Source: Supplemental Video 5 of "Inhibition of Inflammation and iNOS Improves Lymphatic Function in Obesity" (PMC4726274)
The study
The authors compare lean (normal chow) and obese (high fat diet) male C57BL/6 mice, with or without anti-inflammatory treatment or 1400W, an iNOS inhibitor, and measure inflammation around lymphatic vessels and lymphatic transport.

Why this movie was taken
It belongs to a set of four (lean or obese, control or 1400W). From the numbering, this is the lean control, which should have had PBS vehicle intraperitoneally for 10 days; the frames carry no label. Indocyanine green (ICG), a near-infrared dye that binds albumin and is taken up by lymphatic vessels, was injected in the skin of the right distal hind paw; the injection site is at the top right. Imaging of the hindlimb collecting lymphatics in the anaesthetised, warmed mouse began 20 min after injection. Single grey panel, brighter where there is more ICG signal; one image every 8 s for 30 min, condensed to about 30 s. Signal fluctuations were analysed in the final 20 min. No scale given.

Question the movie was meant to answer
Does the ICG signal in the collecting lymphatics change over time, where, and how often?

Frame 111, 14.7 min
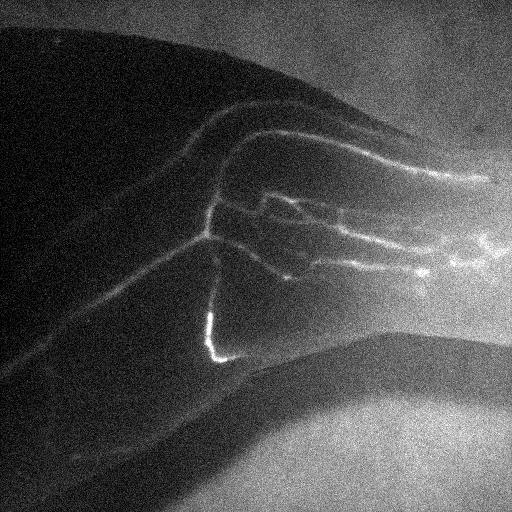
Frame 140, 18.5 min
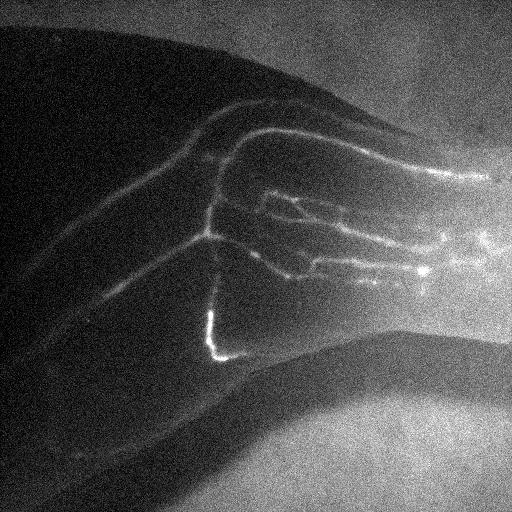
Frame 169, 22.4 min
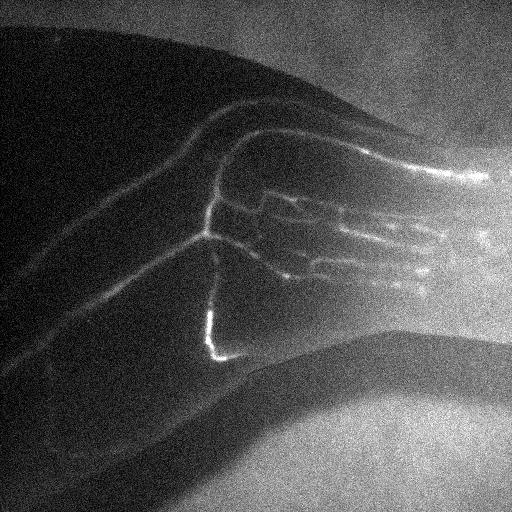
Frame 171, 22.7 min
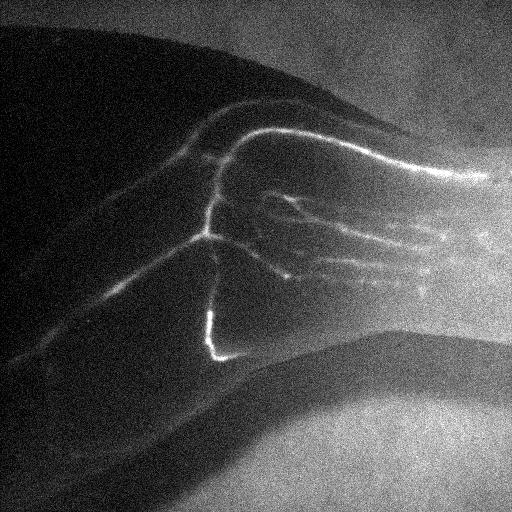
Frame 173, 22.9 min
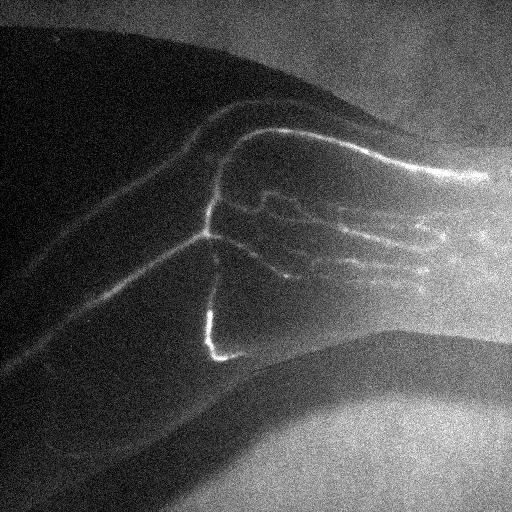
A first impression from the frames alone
Intermittent connection lets one collector apparently spill lymph into its neighbour when its bend is full. Seen: the short side vessel is invisible most of the time and shows when the bend is full, for example near 12.9, 15.3, 24.0, 28.5 and 28.9 min. The long collector's large surges start at this junction with no rise at its own crest. By the notes' count there are eight after 10 min, seven of them within 16 s of the second collector's crest emptying. The vessel already shows faintly by 5.5 min, but clear surges come only from about 13 min. Inference: a pressure-gated relief route joins two collectors usually treated as separate pumps. If so, fluctuations counted in the long collector partly report its neighbour's ejections, which would bias contraction frequency measured at one site. A contraction shared by both vessels could look similar.

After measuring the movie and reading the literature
One lymph vessel fills its neighbour in spurts
In one lean mouse, a short side vessel lights up now and then and, in most cases in the same 8-second frame, a neighbouring lymph vessel brightens only beyond the point where the side vessel meets it, so some of that vessel's apparent pulses are probably lymph entering from next door.

Not testable here, and so said first: direction of flow within an event, whether the bridge is open and valved, and any pressure threshold. The images are 8 s apart and this is one mouse.

Two collecting lymphatics run side by side over the leg, a long upper one and a second one that bends sharply. A short side vessel between them is usually dark. The first reader proposed that it spills lymph from the second into the long one.

The observation holds. All eight large surges after 10 min were recovered, each beginning where the side vessel meets the long collector; no upstream bin reaches z=4. The side vessel is bright in 7/8 (chance 1.5) and the bend in 6/8 (chance 1.9), while the long collector's own crest is raised in 1/8, as expected by chance. Selecting on the side vessel instead, 11/18 bright frames show the long collector raised past the junction (chance 2.9) and 0/18 just upstream. The faint gap lights up too, and the furthest segment peaks one frame later. Transfer through the bridge is the best inference.

Several results go against the wider story. Seven of 18 side-bright frames have no same-frame surge. Across ten surges the segment just upstream rises slightly (p=0.025). Some onsets appear first beyond the junction, so the long collector probably also pumps for itself. The reader's alignment with second-crest emptying is 7/8 against 5.6 by chance.

I found another timing clue. In 8/12 emptyings of the second collector's onward segment the side vessel is bright (chance 2.3, p=0.007; examples). It is emptied in 5/8 large surges (p=0.007), yet only 4/12 emptyings have a surge (p=0.098), its separate segments are mostly not significantly low at surges, and it adds nothing once side-vessel brightness is known. That a squeezed outlet drives the transfer is therefore a hypothesis, as is relief from a full bend.

For measurement, peaks above 12 grey levels in the final 20 min number 0.0 per min at the long crest and 0.8 just past the junction; at 5 grey levels, 0.5 and 1.35. The paper counts such peaks as contractions; Figs 3, 4, 6, 7, 8 and the supplement text show no cross-links. Nothing here shows its group comparison is wrong.

The full pattern appeared in 0 of 5 other movies; two show cross-links. The nearest paper opened, PMC4149501, reports collaterals recruited after node removal; frame-by-frame exchange between intact collectors is what I did not find.

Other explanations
1. Long collector pumping by itself, junction being a boundary between pump segments (about 10% as main cause). For: onsets 110, 117, 196 first seen beyond the junction, crest vs proximal r=-0.28, so own ejections probably also contribute. Against: large surges go with the side vessel 7/8; crest drop or prior rise 0/14.
2. Shared contraction, no transfer (about 5%). For: zero lag at 8 s, and no anatomy. Against: upstream long collector not raised above chance in 8 large surges, gap lights up.
3. Reverse flow, long collector to bend (about 3%). For: frames are too slow. Against: rise lies downstream of the junction and moves proximally; second collector brighter (median up to 56 vs about 25).
4. Artefact of gain, drift, scattered light or overlapping vessels (about 2%). Against: static patch does not rise, abrupt onset at one point, continuous path in event maps.
5. Pressure relief because the bend is full versus outlet squeezed (rival timing causes). Side z: both 2.33, bend only 1.83, emptying only 0.94, neither -0.29. Bend fullness alone does at least as well as emptying, so these are not separated.

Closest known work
Nearest: PMC4149501 (opened), mouse hindlimb near-infrared imaging. Same: pre-existing collaterals take lymph when outflow resistance rises; 3 of 19 normal mice had a collateral route at baseline. Different: recruitment over days after node removal, not frame-by-frame exchange between two intact collectors. That exchange is what is left as new.
PMC5935665 (opened): hindlimb collecting systems and superficial-deep connections; anatomy and surgery, no pulsatile exchange in passages read.
PMC3744037 (opened): two parallel rat tail collectors; no transfer in passages read.
PMC4742072 (opened): model of branched networks with contraction delay at junctions; simulation, merging tree rather than bridge.
PMC4785392 (opened): contractility of one exposed flank vessel; no bridge.
PMC6961945, PMC8668128 (abstracts): detours after ligation. PMC5147819 (abstract): contraction coordination model.

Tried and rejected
Second-crest emptying as surge marker: 7/8 but chance 5.6, p=0.30; a looser version gives 9/14 vs 3.4, p=0.005, or 11/14 vs 7.1, p=0.051, so it depends on definition and is not relied on. Onset only after about 13 min: one at 9.9 min. Onward emptying as direct predictor of surges: 4/12, p=0.098, beta -0.07 given side brightness; downgraded. Emptying test in the first third: too few events, and at z<-1.5 only 2. Seed-correlation maps in S6 and S8: dominated by scattered light. First emptying script failed on an empty list, rerun as a check. Pressure threshold: not testable from brightness.

